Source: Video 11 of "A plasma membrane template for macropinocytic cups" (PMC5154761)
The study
The authors image living Dictyostelium amoebae to ask how cells organise actin polymerisation when they take up fluid by macropinocytosis. They map regulators of actin, such as the SCAR/WAVE complex, relative to signalling molecules in the plasma membrane, such as the lipid PIP3, in growing and in starved cells.

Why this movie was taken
It examines the two reporters in a developed (starved, aggregation-competent) cell of the axenic strain Ax2 given the chemoattractant cyclic-AMP. The stimulus is uniform and saturating (1 µM), added at t = 0. Left panel, grey: PH-CRAC-RFP, which binds PIP3. Middle panel, grey: HSPC300-GFP, a subunit of the SCAR complex, which promotes actin polymerisation through Arp2/3. Right panel: overlay, PIP3 reporter red and SCAR reporter green. Spinning disk microscope, low light. The printed clock (min:sec) runs from -00:30 to 02:48 over 100 frames, so about 2 s per frame. No scale bar is visible in the frames supplied.

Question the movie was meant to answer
After uniform cyclic-AMP, does the distribution of each reporter change, when and where, and how do the two distributions compare?

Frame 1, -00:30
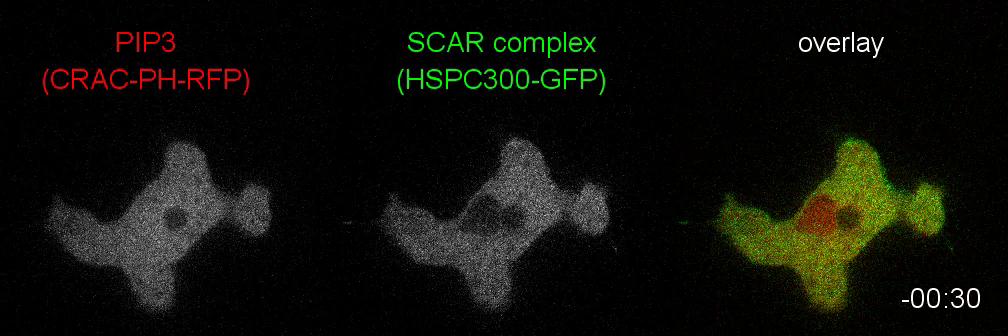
This starved Dictyostelium amoeba has been developed to sense cyclic-AMP, the signal that guides aggregation. In other work, cyclic-AMP receptors act through G proteins and Ras to activate PI3-kinase, which makes PIP3 in the plasma membrane, while PTEN removes it. PH-CRAC leaves the cytosol to bind that PIP3. The SCAR complex, reported by its subunit HSPC300, activates Arp2/3 at the membrane, so that branched actin pushes the edge outward. Uniform, saturating cyclic-AMP gives the cell no direction, so it tests whether both reporters are recruited, and whether SCAR follows PIP3 in time and place or is positioned by other cues.

Thirty seconds before the stimulus, the cell already extends several blunt lobes, but most of both reporters is still in the cytosol. PH-CRAC shows no clear enrichment at the membrane, so there is no detectable PIP3 patch, even on the lobes. SCAR is also mainly diffuse, with at most a thin, weak rim at the tip of one lobe, which may mark modest basal activity there. One rounded compartment excludes SCAR but admits PH-CRAC, and is probably the nucleus; the smaller one beside it largely excludes both and is probably a vacuole. This is the resting baseline.

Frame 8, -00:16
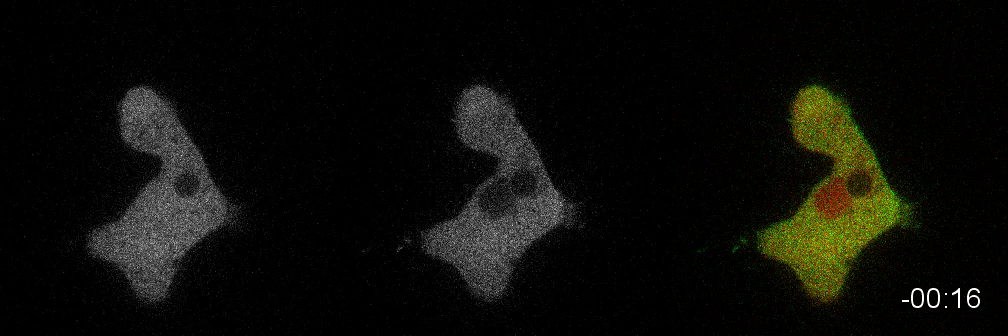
The unstimulated cell is remodelling itself: one lobe lengthens and curls into a bulbous pseudopod over about 14 s, while the two lobes on either side of it shrink, one to a spiky remnant. This is spontaneous motility, since cyclic-AMP is still 16 s away.

SCAR appears briefly on a thin projection at the growing lobe's tip at -00:26, then as a narrow edge there at -00:22, and has largely faded by -00:18. It probably triggers short bursts of Arp2/3-driven actin assembly that push the edge out and then end. Weak SCAR signal also marks the lobe's outer flank and some thin processes, including at the shrinking lobe, so not every SCAR-positive spot need be a site of protrusion.

PH-CRAC stays mostly cytosolic, with only a faint, momentary edge at the tip at -00:22. The lobe therefore grows without a sustained, detectable PIP3 patch, suggesting that basal SCAR activity does not need one.

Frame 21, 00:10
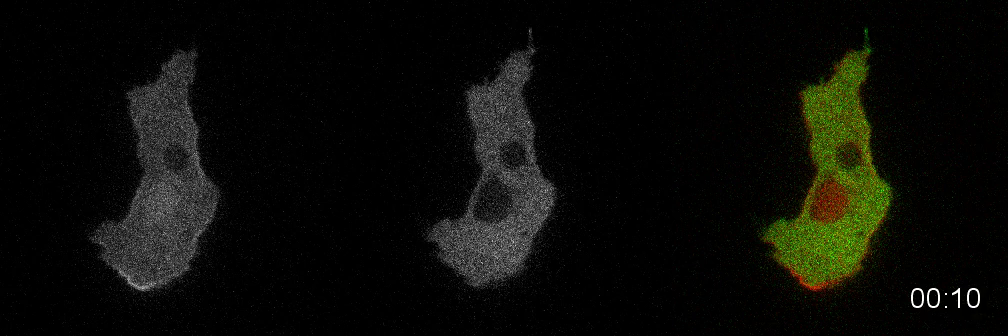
Uniform cyclic-AMP makes the cell recruit both reporters to most of its membrane within 4 s, but SCAR lets go almost at once. At 00:02 SCAR forms a narrow edge between two lobes at the base, before PH-CRAC is detectable there. At 00:04 it lines about two-thirds of the outline, unevenly and most strongly on the shoulder across the cell, and its cytosolic level falls by about a fifth; PH-CRAC already lines more than four-fifths. This near-global SCAR response is too widespread to be the spontaneous activity seen on scattered tips before the stimulus. The gaps between the lobes fill into a rounded margin as it happens, consistent with a brief burst of Arp2/3-driven actin; in other work a uniform dose gives a transient peripheral F-actin peak at about 12 s [PMC3795335].

By 00:06 SCAR is back in the cytosol, apart from spots at the spiky upper tip. PIP3 is then near its peak, and the cytosol has lost about a third of its PH-CRAC, so the nucleus stands out, probably because its pool exchanges slowly. By 00:10 PIP3 has mostly faded to a crescent at the base of the cell body, without SCAR. PI3-kinase activation is probably adapting even though cyclic-AMP remains, while PTEN removes PIP3. PIP3 is therefore not sufficient to hold SCAR at the membrane, and the two responses are probably switched off separately.

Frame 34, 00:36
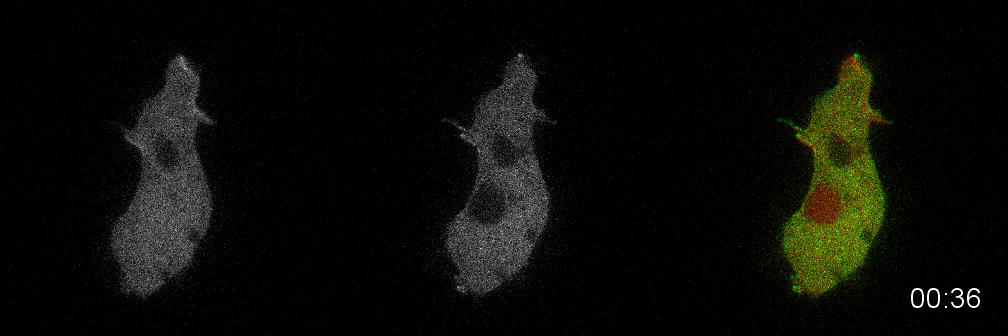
The cell ends its first PIP3 response and begins a second, patchy phase, although saturating cyclic-AMP presumably remains. The basal PH-CRAC crescent fades by about 00:18 and the cytosol refills until the nucleus no longer stands out, as expected if the probe was released when PIP3 was broken down.

From 00:22 to 00:28 PH-CRAC stays diffuse, while SCAR marks fine projections at the upper tip and shoulder and small spots at the base. The side lobe at the base is drawn in and the body becomes smoother, possibly the "cringe" known from other work.

By 00:32 SCAR lines a thin spike on one flank, and a small PH-CRAC-containing knob emerges opposite. By 00:36 PH-CRAC is enriched at the upper tip and the bases of both flank spikes, with SCAR mostly at their outer parts. New PIP3 patches thus arise near SCAR sites, but the two only partly overlap, and SCAR can appear first. Local feedback probably restarts PIP3 production there.

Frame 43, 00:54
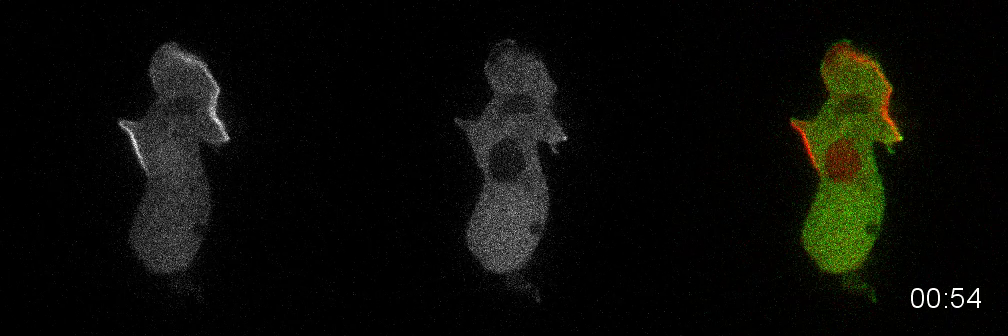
The cell consolidates its second PIP3 response into two stable domains in its upper half. By 00:40 the small patches at the upper tip and one flank have merged into a continuous band, while the opposite patch lengthens along the base of its spike. Both persist to 00:54, when they line about a third of the outline, as PH-CRAC dims in the cytosol by about a fifth, consistent with recruitment from that pool. In other work, PIP3 patches triggered by cyclic-AMP appear to organise themselves, implying positive feedback [PMC5813501]; that feedback, with PTEN restricting PIP3 elsewhere, probably sustains these two under uniform cyclic-AMP.

SCAR does not build up to match. The thin SCAR-lined spike is withdrawn, and SCAR stays mostly cytosolic, with a focus on one flank protrusion at the end of the PIP3 band at 00:40 and again at 00:54, and weak, changing spots on other edge projections between. Even long-lived PIP3 is therefore insufficient for strong, uniform SCAR recruitment.

The pointed upper end broadens into a lobed front, while the PIP3-poor base rounds up and retracts, leaving a faint tail, and the nucleus moves toward the front. The cell is therefore asymmetric at this moment, but ten seconds of front and rear do not show a lasting polarity.

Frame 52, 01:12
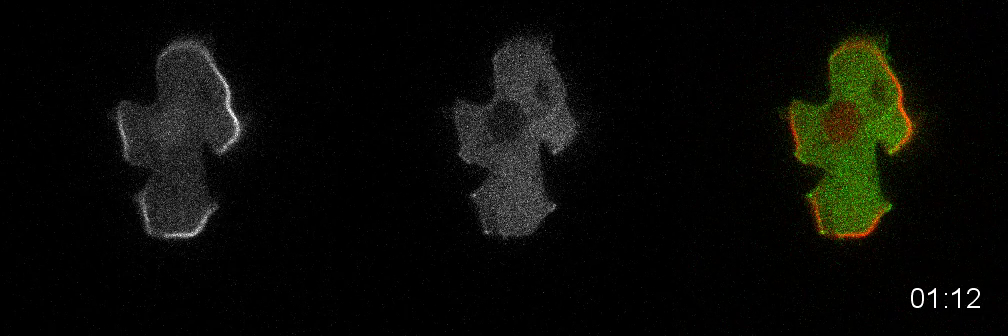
The cell opens a third PIP3 domain at its former rear, so the asymmetry of the last interval was not a stable polarity. The base stays rounded and PIP3-poor until 01:00. At 01:02 a SCAR spot appears on one side, beside a faint process containing PH-CRAC. By 01:04 PH-CRAC is enriched on this process, by 01:06 it forms a crescent there, a second patch follows on the opposite side by 01:08, and by 01:12 they nearly join while the base flattens and spreads into corners. The three domains then line more than half of the outline. With cyclic-AMP presumably still uniform, local feedback probably ignites PIP3 wherever the membrane is excitable. The two older domains persist.

SCAR now shows a clearer pattern: it concentrates in small spots at the ends of PIP3 domains, on the corners of the base and flank lobes, and stays weak along their middles. PIP3 may therefore help to position SCAR at its borders, where Arp2/3 could draw out the corners. Alternatively, SCAR-driven protrusions may limit the patches; the early spot at 01:02 cannot settle the order.

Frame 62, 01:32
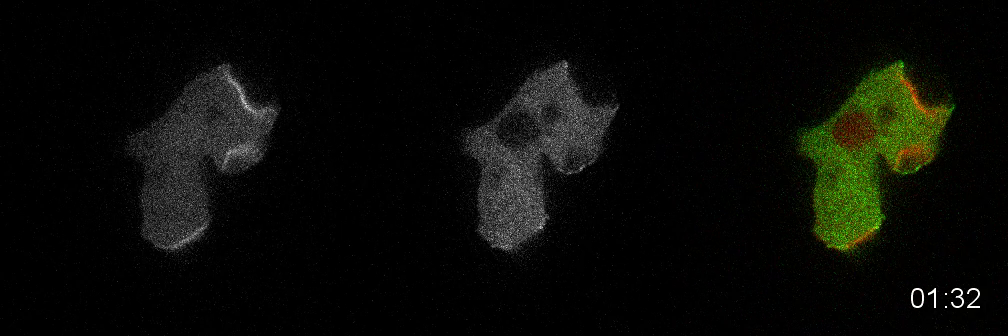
The cell now turns its longest PIP3 domain into what looks like a cup or ruffle, with SCAR at the rim. PH-CRAC already lines this flank when a SCAR focus brightens at the domain's lower end at 01:22. By 01:26 a thin protrusion extends beyond the band, and by 01:28 SCAR lines its outer edge. PH-CRAC stays mainly inside, along an inner line. Because this probe marks membrane, the inner line probably is the cup's wall or floor, although one optical plane cannot prove a cup or show fluid uptake.

By 01:32 the PIP3-lined membrane above is concave between two SCAR-tipped projections, while an inner PH-CRAC arc lies behind a SCAR-dotted lobe. Here PIP3 clearly precedes the SCAR rim, favouring the idea that a patch helps position SCAR at its border.

Elsewhere PIP3 is lost: from the upper tip by 01:16, from the opposite flank, largely by 01:26, and from part of the base by 01:32. These patches are therefore transient, and competition for shared components may contribute.

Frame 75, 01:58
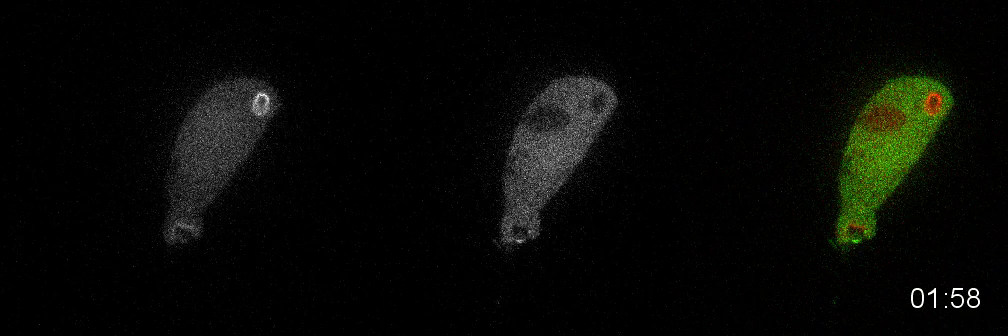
The cell closes its upper PIP3 patch into what is almost certainly a macropinosome, which settles the cup reading. PH-CRAC lines the cup's floor while SCAR marks a thin wall arching over it at 01:36–01:40; by 01:50 the cup is deep and narrow, with SCAR at its lip. By 01:54 a closed PH-CRAC ring sits inside the cell without a SCAR rim, so SCAR has left while PIP3 remains. The ring is smaller at 01:58, through shrinkage or a change of plane.

A second cup forms at the base. SCAR-marked walls reach well beyond the PIP3 floor by 01:40, and the space between lacks both cytosolic probes, as expected for outside fluid rather than a bleb. The far wall looks detached at 01:50, probably joined out of plane, then collapses; by 01:58 a smaller PIP3-lined pocket with SCAR at its outer lip remains, perhaps closing.

The flank lobe's PIP3 arc vanishes by 01:40 without a visible vesicle, probably an aborted cup. As the protrusions resolve, the body becomes smooth and elongated. SCAR at the edge of PIP3 probably drives the walls outward through Arp2/3.

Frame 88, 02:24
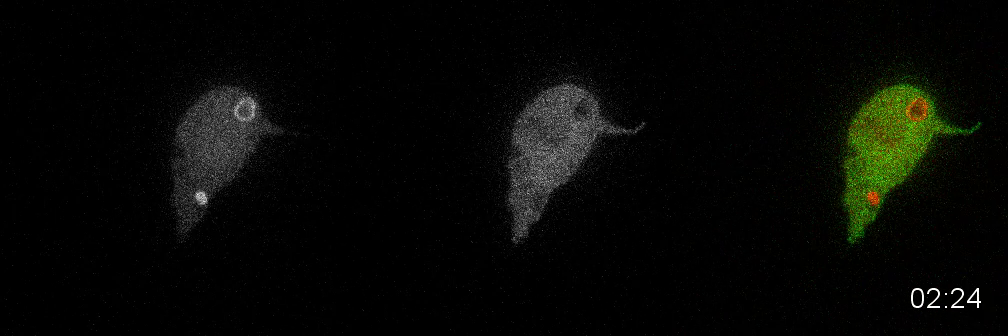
The cell finishes taking in the basal cup while SCAR starts a new protrusion without a PIP3 patch. SCAR leaves the cup's lip by 02:00, just as PH-CRAC closes into a small ring; the pocket shrinks to a compact spot by 02:08, and its PH-CRAC signal roughly doubles between 02:04 and 02:12. By 02:24 that spot has moved into the cell body, so it is very probably a small macropinosome. Its brightening may mean PIP3 is concentrated or still being made, or that more of it entered the plane. The base narrows to a point behind it, with a brief SCAR focus at the tip at 02:16.

The upper macropinosome keeps its PH-CRAC ring without a SCAR coat throughout. PIP3 thus outlasts SCAR by about 30 s and does not recruit it to the closed vesicle. The ring stays small and thick until about 02:12, shows a PIP3-positive knob at 02:14, then becomes larger and rounder by 02:20. The vesicle may be a lobed one that rounds up, or may fuse with a small neighbour; one plane cannot exclude turning.

From 02:16 a thin process grows from the flank near this vesicle. SCAR runs along it, while PH-CRAC is only faint, mainly at its base. No PIP3 patch remains on the surface, so SCAR can act without one, as before the stimulus.

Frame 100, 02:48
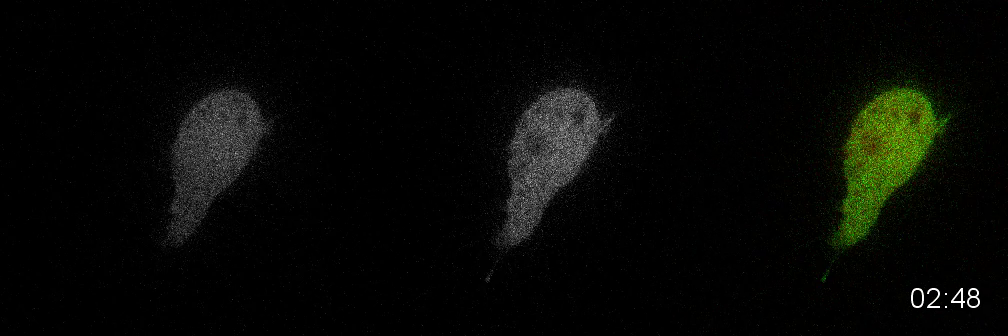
The cell strips PIP3 from both internalised macropinosomes, ending their signalling identity. The upper PH-CRAC ring falls sharply between 02:24 and 02:26, about 30 s after it was first seen closed, and only a weak ring is visible until about 02:40. The SCAR-excluding void is lost at 02:26–02:28 too, so the vesicle probably left the plane briefly; but when void and ring return at about 02:30 the ring is still weak, so most of its PIP3 had gone. The void then outlasts the ring, so the vesicle probably persists and only its lipid has changed. The basal vesicle dims from 02:26 and has faded by about 02:32, with a faint trace deeper inside at 02:36. In other work released macropinosomes also quickly lose PIP3 [PMC7614961]. Lipid phosphatases probably convert it, although vesicle movement out of plane could contribute.

SCAR stays active at the surface without PIP3 patches. The flank process thickens at its base, then shortens to a stub with SCAR at its tip at 02:40 and a small spike by 02:48. The thin tail thread, with a SCAR spot at its end, is probably a retraction fibre.

Overall, uniform cyclic-AMP evokes a brief, nearly global response of both reporters, SCAR's seen only at 00:04 and PIP3's outlasting it by several seconds. Local PIP3 patches then follow, with SCAR at patch edges and cup rims, or on PIP3-poor projections.

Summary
In this starved amoeba, cyclic-AMP receptors probably activate PI3-kinase through G proteins and Ras, as known from other work. PH-CRAC reports the resulting PIP3, and HSPC300 reports SCAR, which drives branched actin assembly through Arp2/3. Before the stimulus, the cell extended lobes with brief SCAR edges and no sustained PIP3 patch. At 00:04 both reporters lined most of the membrane. By 00:06 SCAR was back in the cytosol while PIP3 was near its peak; by 00:10 only a basal PIP3 crescent remained, and by about 00:18 that had faded, probably through adaptation and PTEN. From about 00:32 the cell made new, separate PIP3 patches, probably through local feedback, and by 01:12 three domains covered more than half of its outline. SCAR gathered in spots at their borders. From 01:22 to 02:10, two patches became cups with SCAR at the rim and closed into probable macropinosomes, while other patches vanished. SCAR left at or near closure; PIP3 stayed bright on the upper vesicle for about 30 s and had disappeared from both by about 02:40. The cell ended elongated, without PIP3 patches but with SCAR on thin projections.

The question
Both distributions change, in two phases. In the first, both reporters reach most of the membrane by 00:04: PH-CRAC on more than four-fifths of the outline, SCAR on about two-thirds, patchily, after a local SCAR edge at 00:02. SCAR's rim is gone by 00:06, whereas PIP3 stays nearly global to about 00:08 and is reduced to a crescent at 00:10. In the second, PIP3 forms long patches from about 00:32 (01:12), while SCAR occupies patch ends (01:12) and cup rims (01:28–01:50; basal cup at 01:58), staying weak along patch middles, and also marks PIP3-poor projections. So the two overlap broadly only at first, then lie side by side. PIP3 is neither sufficient to hold SCAR nor, at detectable levels, required. The early SCAR rim is not confined to patch borders, so cyclic-AMP can probably recruit SCAR by a route other than the border of a PIP3 patch. The movie answers clearly for this cell's distributions, but only partly for cause: it shows one cell in one plane, and 2 s frames catch the SCAR peak only once.

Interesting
1. The starved cell turns patches that follow a chemoattractant into cups. Chemotactic and fluid-uptake signalling may share one PIP3 patch module: a growing Ax2 cell in the same study makes similar PIP3 cups with SCAR at the rim, with no stated stimulus, and cyclic-AMP is known to trigger self-organising PIP3 patches [PMC5813501]. I am fairly confident of the closed upper vesicle, less so that cyclic-AMP caused it. Test: add fluorescent dextran, image in 3D and compare with buffer-treated cells.

2. SCAR leaves at closure, but PIP3 stays on the upper vesicle, bright for about 30 s and faint for about 15 s more. Closure may remove SCAR's activator or the patch border that positions it. The order is well supported; the mechanism is a guess. Test: image active Rac and Ras with SCAR through closure, and follow PIP3 loss in lipid-phosphatase mutants.

3. Patches arise at separate sites, including the former rear, under presumably uniform cyclic-AMP, and some vanish as cups develop. This suggests an excitable membrane with competition for shared components. My confidence is moderate for excitability and low for competition. Test: trigger local Ras or PI3-kinase activation optogenetically and ask whether distant patches shrink.

